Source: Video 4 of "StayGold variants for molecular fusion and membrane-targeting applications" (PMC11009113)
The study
The authors engineer monomeric and tandem-dimer versions of the green fluorescent protein StayGold, for tagging proteins and membranes, and test them in live cells.

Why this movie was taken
It compares two green tags on the same endogenous protein under the same optical conditions. In human HCT116 cells, CRISPR-Cas9 was used to tag CAP-H, a subunit of the chromosome-binding complex condensin I, at its C terminus. Left: CAP-H-mClover3 (line #899). Right: CAP-H-td5oxStayGold, a tandem dimer (line #897). Grey shows tag fluorescence only; the cells of interest are in prometaphase, with CAP-H on mitotic chromosomes. Spinning-disk confocal, continuous 488 nm excitation (2.24 W per square cm); each frame is a maximum projection of a 2.5 µm stack (0.25 µm steps). The caption gives one volume every 6.9 s for 278 s. The printed clock runs 00:00 to 39:00, which does not match; it may be counting frames (about 40). No scale bar in the frames.

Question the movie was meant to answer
How does the signal from each tag behave over time under the same illumination, and what do the labelled chromosomes do?

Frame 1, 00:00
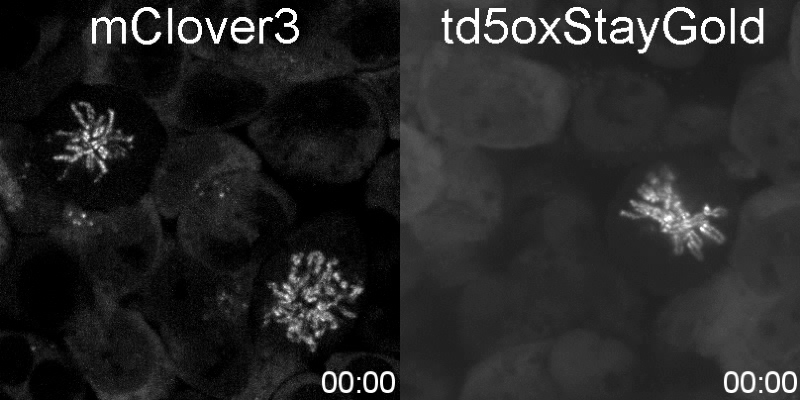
Condensin I is a ring-shaped ATPase complex that extrudes chromatin loops and helps compact and stiffen each mitotic chromatid; CAP-H is its kleisin subunit, bridging the two SMC arms. In other human cells, condensin I is cytoplasmic in interphase and reaches chromosomes only after nuclear envelope breakdown, concentrating along chromatid axes (PMC6028534). Because the endogenous gene carries the tag, fluorescence reports CAP-H at near-native levels. Continuous excitation will now test how long each fluorophore can report it before photobleaching, while spindle microtubules and motors move the chromosomes.

Three cells are in prometaphase, two with mClover3 and one with td5oxStayGold. CAP-H is already loaded along their condensed chromosomes, and some arms resolve into parallel strands, probably sister chromatids. The mClover3 chromosomes form rosettes with arms radiating outward, an early-prometaphase arrangement known from other human cells (PMC5832872), while the td5oxStayGold set is more elongated with arms still splayed, so no tight metaphase plate has formed. Cytoplasm around all three chromosome sets is darker than in many interphase neighbours, consistent with part of the CAP-H pool having moved onto chromatin; in HeLa cells more than 60% of condensin I stays cytoplasmic even at metaphase (PMC6028534). Interphase nuclei are darker than their cytoplasm, plainly in the mClover3 cells and only slightly in the hazier td5oxStayGold panel. A few bright cytoplasmic puncta may be lysosomal or autofluorescent. Display scaling may differ between panels, so each tag's fading relative to its own start is the safer comparison.

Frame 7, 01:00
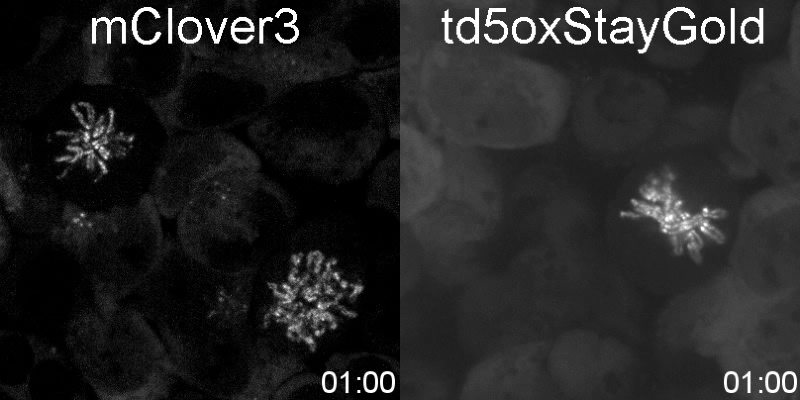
The mClover3 pool has begun to bleach: within one interval interphase cytoplasm loses about a quarter of its displayed brightness and both mitotic chromosome sets about a seventh, while td5oxStayGold chromosomes and cytoplasm stay within about 1% of their start. The dilute cytoplasm sits closer to the display's black level, so its larger drop need not mean faster bleaching. Loss of protein is unlikely over seconds, and both tags still outline the chromosomes clearly, so CAP-H still occupies the arms.

Chromosome arrangement barely changes. Both mClover3 rosettes keep their radiating arms and the td5oxStayGold set stays splayed, with only slight shifts of individual arms. In HeLa cells, kinetochores drawn poleward in early prometaphase move at about 16 µm per minute (PMC5832872), and even much slower motion would rearrange the arms within a full minute, so these small displacements support the idea that the clock counts 6.9 s volumes.

Bright puncta in the interphase cell below the upper mClover3 mitotic cell rearrange within their cluster. That suits mobile vesicles, probably endosomes or lysosomes, rather than chromatin-bound condensin.

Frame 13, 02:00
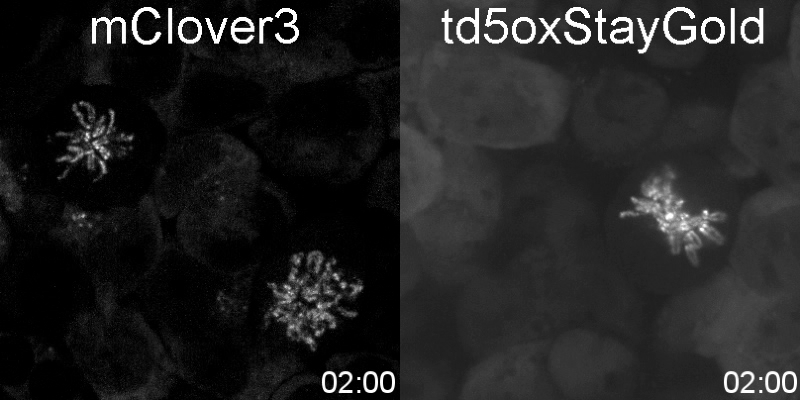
The mClover3 reporter keeps losing fluorescence while CAP-H itself probably still occupies the chromosomes. By about 14 s of illumination, both rosettes have lost about a quarter of their displayed brightness and interphase cytoplasm about two fifths or more, yet the strands and loops keep their outlines. Cytoplasm of the mitotic cells falls too. That fits photobleaching better than condensin release, which should be confined to mitotic cells and raise their cytoplasmic signal. In HeLa cells, condensin I stays on metaphase chromosomes for about 2 min (PMC6028534), so little turnover is expected in one 6.9 s step, and incoming molecules would come from an illuminated pool too.

The td5oxStayGold chromosomes and cytoplasm show no clear fading. One spot near the middle of this set brightens as nearby arms shift, probably through overlap in the projection rather than new CAP-H loading. All three cells remain in prometaphase, with no net congression yet visible.

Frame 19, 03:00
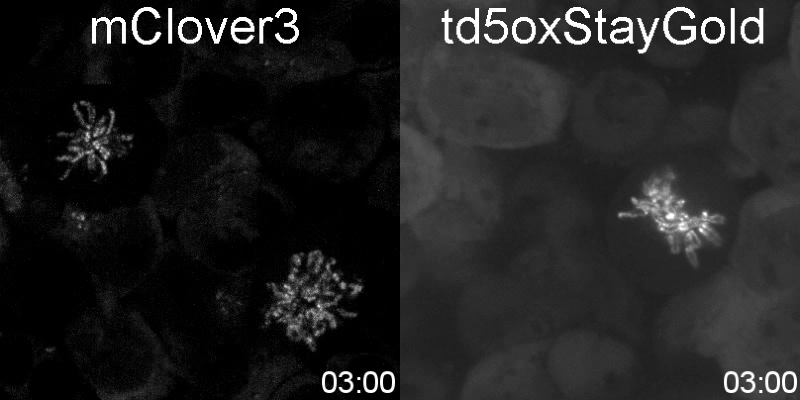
The mClover3 tag continues to bleach on CAP-H that is probably still chromosome-bound. Both rosettes have now lost about a third of their starting displayed brightness in about 21 s but keep their arms and paired strands, while interphase cytoplasm has lost more than half and the faint puncta in the large cell between the two mitotic cells are almost lost. This need not mean that the soluble pool bleaches faster. Condensin is concentrated along chromatid axes, so an equal fractional loss leaves the arms visible while the dilute cytoplasmic signal sinks toward the display's black level.

The td5oxStayGold chromosomes and neighbouring cytoplasm hold their brightness, so this reporter still shows both the bound and soluble CAP-H pools. Its bright central spot persists, which fits arms remaining overlapped, though a locally dense CAP-H region is also possible. A few peripheral arms shift slightly, probably through spindle forces or thermal bending, but none of the three chromosome sets advances visibly toward a metaphase plate.

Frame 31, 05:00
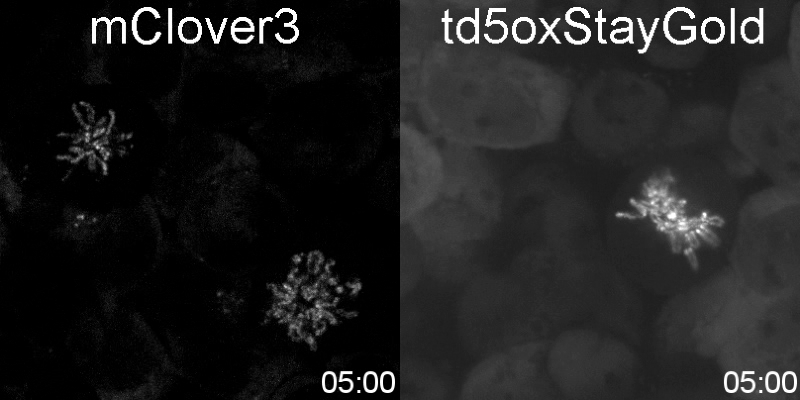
The mClover3 signal bleaches further over these two volumes (about 14 s by the caption), and both rosettes are now near half of their starting displayed brightness after about 35 s. Condensin I probably still occupies the chromatids, because their loops and paired strands persist, although interphase cytoplasm is barely detectable. The puncta below the upper mitotic cell outlast the surrounding cytoplasm, as a concentrated or partly autofluorescent vesicle signal would.

The lower mClover3 set keeps its outward-pointing arms and a darker gap near its centre. In other human cells, early prometaphase chromosomes form a rosette around the nascent spindle (PMC5832872), with centromeres drawn inward and arms pushed out by polar ejection forces; this may be such an arrangement seen nearly along the spindle axis. A few arms at its outer edge shift slightly, without net congression.

The td5oxStayGold chromosomes and surrounding cytoplasm keep their brightness, and the central spot persists. On the lower flank, one hairpin slides outward until its inner end, marked by two bright spots, clears the hairpin above it, and an arm on the opposite flank reaches further out. Chromosomes are therefore still being moved individually, probably by spindle forces, without gathering.

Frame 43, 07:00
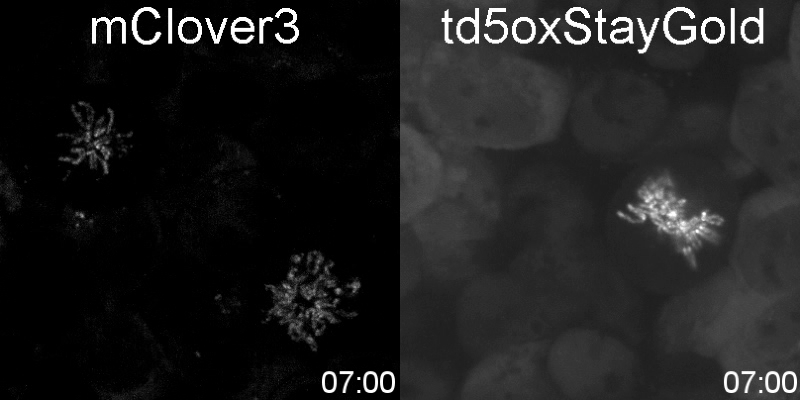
Condensin I probably remains on the chromatids while its mClover3 tag goes on bleaching, to about two fifths of the starting displayed brightness some 48 s into illumination by the caption's timing. Both mClover3 rosettes keep their loops and paired strands, and the interphase cytoplasm sinks close to black. Small puncta turn up in places that were dark before, including one in the cytoplasm below and to the left of the lower rosette. These are probably vesicles drifting into the imaged slab, since new CAP-H synthesis would be far too slow.

The td5oxStayGold chromosomes and interphase cytoplasm show no clear loss, so the soluble pool is still readable. On the lower flank, one hairpin blurs and almost vanishes and its neighbours soften, while the hairpin that has slid free stays visible. With no fading elsewhere, the lost arm has probably tilted or moved out of the thin slab rather than lost CAP-H. An arm on the opposite flank now looks more like a hairpin, probably because it bent or tilted and exposed both strands. The overall arrangement is unchanged, and all three cells remain in prometaphase.

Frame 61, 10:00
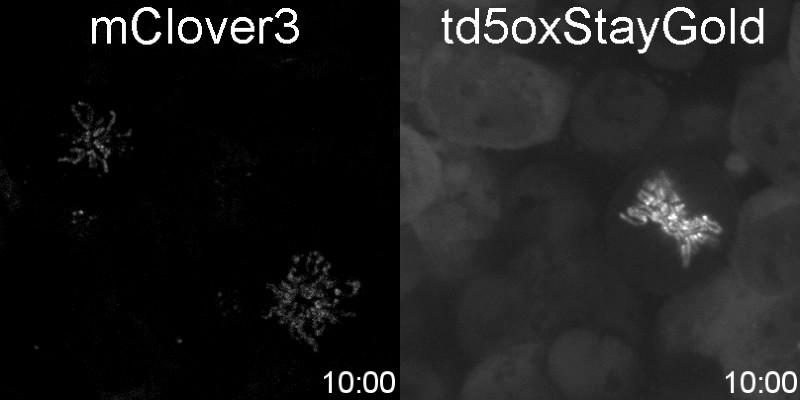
The mClover3 tag is now nearly exhausted as a reporter of soluble CAP-H. Interphase cytoplasm has sunk almost to black and both rosettes show about a quarter of their starting brightness, about 70 s into illumination by the caption's timing. Most arms and loops keep their places, though one arm at the lower rosette's outer edge straightens, so condensin I probably still occupies the chromatids while chromosomes keep moving. Individual complexes may already have exchanged, since condensin I stays bound for only about 2 min in HeLa metaphase (PMC6028534).

One small punctum in the cytoplasm below and to the left of the lower rosette travels steadily away from it, covering roughly a quarter of the rosette's width. Such persistent motion suits a motor carrying a vesicle along microtubules better than diffusion, and strengthens the vesicle reading.

The td5oxStayGold chromosomes and cytoplasm stay bright. More arms resolve as paired strands or hairpins, probably because they tilted or shifted within the imaged slab. Beside this mitotic cell, a dim patch against an interphase neighbour rounds up and brightens over the last two volumes. It could be a cytosol-filled bleb, probably from that neighbour, whose brightness it matches better. All three cells remain in prometaphase.

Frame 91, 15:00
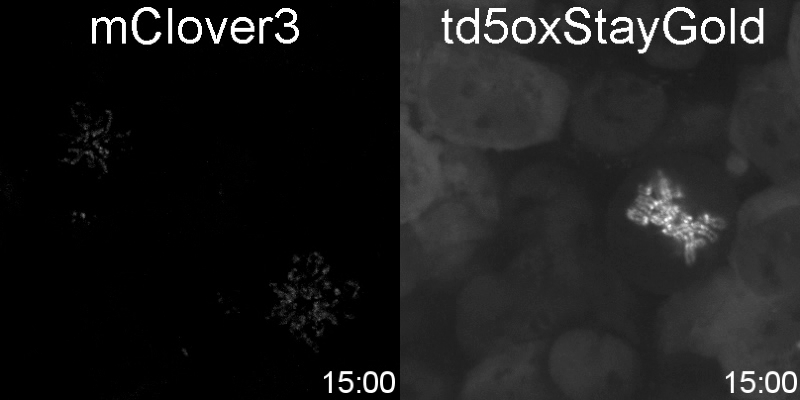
Condensin I probably still lines the mClover3 chromatids, but the bleached tag now reports it only in fragments, at about 15% of the starting displayed brightness. About 100 s into illumination by the caption's timing, many strands of both rosettes have broken into dim beads that still follow most of the arms' earlier positions. Net detachment of condensin would not leave that pattern, although exchange within the bleached pool would be invisible. The beads are more likely stretches still above the display's black level than newly formed CAP-H clusters. The lower rosette's central gap persists, which supports the ring-like prometaphase arrangement.

The td5oxStayGold chromosomes and cytoplasm stay close to their earlier brightness, so real movement is easier to follow. Late in the interval, the hairpin arm on one flank draws inward while arms at the opposite end shift slightly outward; neighbouring cells stay put. Spindle forces or a small rotation of the whole set could do this, and it falls short of congression. The rounded body beside this cell stops growing and holds its size. A bleb that has swollen quickly and then stalled would look like this; in colorectal DLD1 cells, blebs expand much faster than they retract (PMC7817837).

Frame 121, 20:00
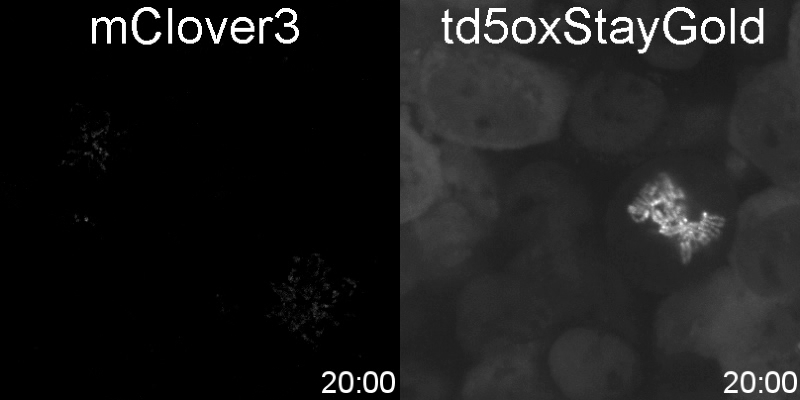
Spindle forces are probably repositioning individual chromosomes in the td5oxStayGold cell without yet gathering them into a plate. At one end of the set, a short side arm gradually merges with its neighbours, and the arms there end up as a fan of roughly parallel, paired strands. At the other end, a darker gap opens among the arms. Polar ejection forces acting on arms while kinetochores hold the centromeres could produce this, as could tilting within the slab. The whole set travels little, so congression is still not evident.

CAP-H remains readable along these chromatids and in the cytoplasm about 138 s into illumination by the caption's timing, with at most slight fading. The rounded body beside the cell dims late while neighbouring cytoplasm persists, so it has probably retracted or moved out of the slab rather than bleached.

The mClover3 rosettes sink to sparse specks within their old outlines. Their arms can hardly be traced, so this tag no longer tests CAP-H retention well.

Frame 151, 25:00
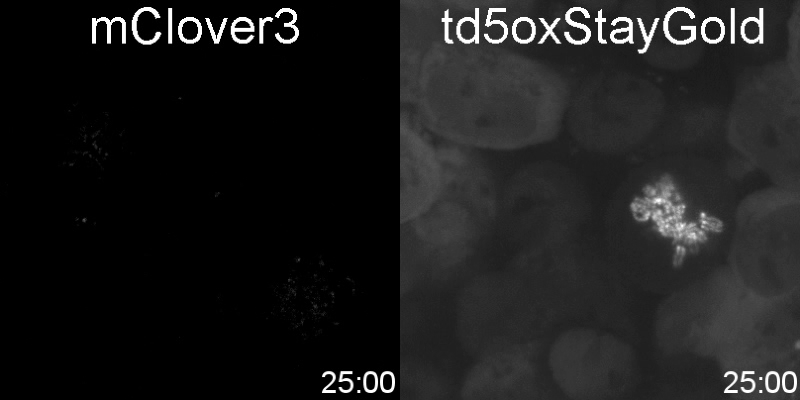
Individual chromosomes in the td5oxStayGold cell keep being repositioned, probably by spindle microtubules, while the set as a whole stays in prometaphase. The paired-strand arm on its lower flank gradually separates from the main mass, leaving a darker gap at its base. At the fan-shaped end, the strands nearest that arm fade from view and the rest sharpen into a compact parallel bundle whose tips draw together late in the interval. Neighbouring cells stay put, so this is not stage drift, but arms tilting through the thin slab could contribute. The loop at the opposite end persists, and no plate forms. The paired strands probably mark the axes of sister chromatids still lying side by side.

CAP-H remains readable on chromatids and in cytoplasm about 173 s into illumination by the caption's timing, with perhaps slight fading. The mClover3 rosettes thin to scattered specks that no longer trace arms, so their chromosome movements cannot be compared. The isolated puncta that appear away from them are probably vesicles.

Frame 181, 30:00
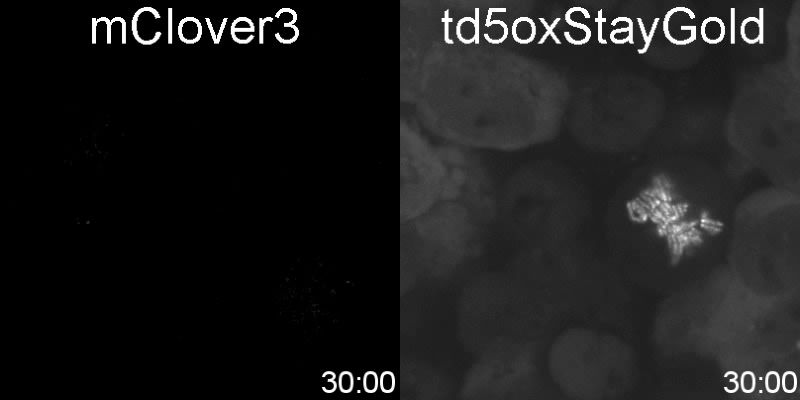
Chromosomes in the td5oxStayGold cell are becoming more ordered, probably as spindle microtubules orient them, though they have not formed a tight plate. The gap beside the lower flank arm closes midway through the interval as paired strands appear next to it, so that arm now belongs to a small fan. This makes its earlier separation look partly like neighbours tilting out of the thin slab, rather than lasting detachment. The compact side bundle changes the other way: early on, a dark gap opens at its base and cuts it off from the main mass, and one of its strands fades while the others turn, leaving two strands with bright inner ends. At the opposite end, a crowded, looped cluster gradually resolves into several strands lying side by side, while the outer loop stays open. Side-by-side alignment could reflect developing kinetochore attachments and biorientation, but rotation through the slab could look similar, and kinetochores are unmarked.

CAP-H still resolves paired chromatid axes about 207 s into illumination by the caption's timing, with little visible loss of chromosomal or cytoplasmic signal. The mClover3 rosettes are almost extinguished, at about 1% of their start, so they no longer report chromosome position or condensin retention.

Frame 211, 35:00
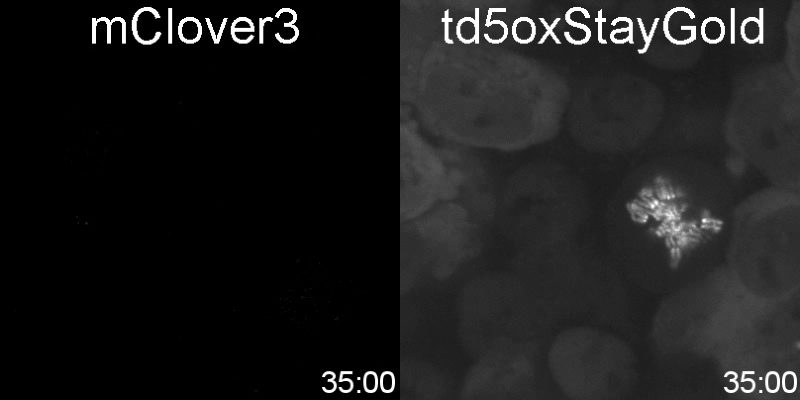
Spindle forces probably keep adjusting individual chromosomes in the td5oxStayGold cell, which is still in prometaphase with no plate. The arms between the looped end and the flank fan draw apart, and the darker notch between them deepens gradually. The compact side bundle turns slightly and thins as a third strand fades, so one arm stands out as a clear pair of strands, probably sister-chromatid axes, with a bright spot at its base. Similar paired spots sit at the inner ends of other arms, including the flank arm and two at the looped end. One spot alone could be overlap, but a pair at the inner end of several arms suggests CAP-H enriched near centromeres; condensins reach high concentrations at centromeres and telomeres in other human cells (PMC6028534). No centromere marker is present to confirm it. The flank arm stays put, and the nearby loop becomes less open. Tilting through the thin slab could explain part of this.

A small rounded body reappears beside the cell early in the interval and persists. If it is the earlier one, its dimming was not bleaching; it left the slab or retracted and returned, as repeated blebbing would.

CAP-H stays readable about 242 s into illumination by the caption's timing, with at most slight fading, while the mClover3 chromosomes are virtually lost.

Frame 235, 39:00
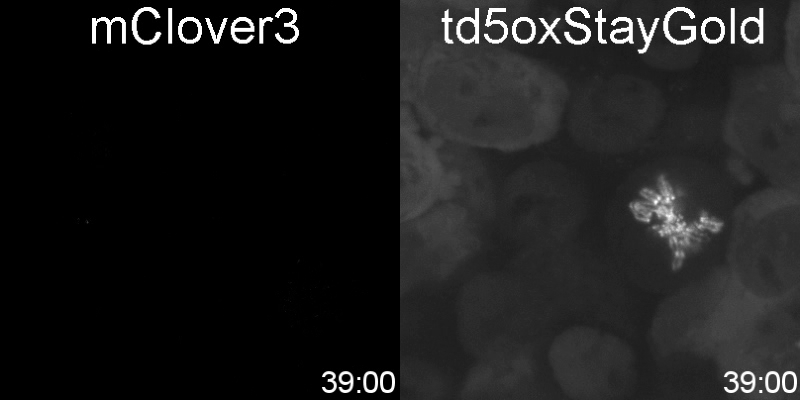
Spindle forces probably continue to spread individual chromosomes in the td5oxStayGold cell, which ends the movie in prometaphase with no plate. At the looped end, the arms gradually separate into distinct hairpins of paired strands, while the broad neighbouring bundle narrows to a tapered pair as its side strands fade, probably by tilting out of the slab. The centre of the set also thins, leaving small bright spots. These could be CAP-H enriched near centromeres or strands seen end-on. The bright spot in the side bundle weakens as its strands shift, so overlap probably added to it, whereas the two spots at the flank arm's inner end persist as that arm drifts slightly outward, which suits true local enrichment.

The rounded body beside the cell gains a second lobe early in the interval and stays two-lobed, as when a new bleb swells beside an older one; it is probably a deformable protrusion of a neighbouring cell.

About 269 s into illumination by the caption's timing, td5oxStayGold still reports chromosomal and cytoplasmic CAP-H, with roughly a tenth of the chromosomal signal lost from the display, part of it through arms leaving the slab. mClover3 leaves a few specks and one punctum; its loss reflects bleaching, and cannot show whether condensin stayed bound.

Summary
Condensin I loops and stiffens mitotic chromatids, while spindle microtubules move the chromosomes; tagged CAP-H reports the complex at near-native levels. At the start, CAP-H already lines the chromosomes of three prometaphase cells, and their cytoplasm is darker than that of many interphase neighbours, consistent with part of the pool having moved onto chromatin. Times here assume the clock counts 6.9 s volumes.

mClover3 dims from the first interval. Its chromosomes fall to about two thirds of their starting displayed brightness by about 21 s (clock 03:00), half by about 35 s (05:00), a quarter by about 69 s (10:00) and 3% by about 173 s (25:00); by about 269 s (39:00) almost nothing remains. Fading arms mostly kept their positions, so CAP-H probably still occupied them early on, but individual complexes may have exchanged, since condensin I stays bound for about 2 min in HeLa metaphase (PMC6028534).

The td5oxStayGold chromosomes stay readable throughout. Paired strands, probably sister-chromatid axes, separate, bundle and tilt, probably through spindle forces and rotation through the slab; one side bundle is temporarily cut off from the main mass around 26:00. No metaphase plate or anaphase appears.

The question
The movie answers the photostability question clearly. Against its own start, mClover3 halves by 05:00 and is virtually lost by 39:00, whereas td5oxStayGold still shows about nine tenths of its chromosomal signal at 39:00, with part of that small loss due to arms leaving the slab. Shared loss in mitotic and interphase cells, without a rise in mitotic cytoplasm, points to bleaching. True bleaching rates and initial brightness cannot be compared, because black level and display scaling may differ, the tandem dimer carries two fluorophore domains and few cells are shown.

The chromosome question is answered partly. Arms rearrange in the td5oxStayGold cell throughout without congressing. The mClover3 rosettes show small arm movements up to about 10:00, then fade too far to follow.

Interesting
First, the td5oxStayGold chromosomes form no plate in about 4.6 min. That alone is no sign of delay: in another movie of the same line, imaged only once a minute, cells still lack a plate more than 20 min after CAP-H reaches their chromosomes. Those cells had been released from arrest and DNA-stained, so an effect of the tag, dye or light is not excluded. Timing mitosis in untagged and tagged cells under low and high light doses, with kinetochore and tubulin markers, would separate these.

Second, CAP-H is uneven along chromatid axes. Some bright spots come and go and are probably overlap, but pairs of spots recur at the inner ends of several hairpins, and one such pair remains on the flank arm late in the movie. I am moderately confident that these mark enrichment near centromeres, where condensins reach high concentrations in other human cells (PMC6028534). Finer three-dimensional imaging with CENP-A and DNA labels would test it.

Third, mitotic cytoplasm is darker than many interphase neighbours. In the other movie of this line, one cell's cytoplasmic CAP-H falls to about half within several minutes as its chromosomes load, while an interphase neighbour changes little, which supports recruitment. In HeLa cells more than 60% of condensin I still stays cytoplasmic (PMC6028534), so the bound share should not be overstated. Calibrated volumes would measure it here, and FRAP or photoconversion would test exchange, which bleaching in this movie cannot reveal.

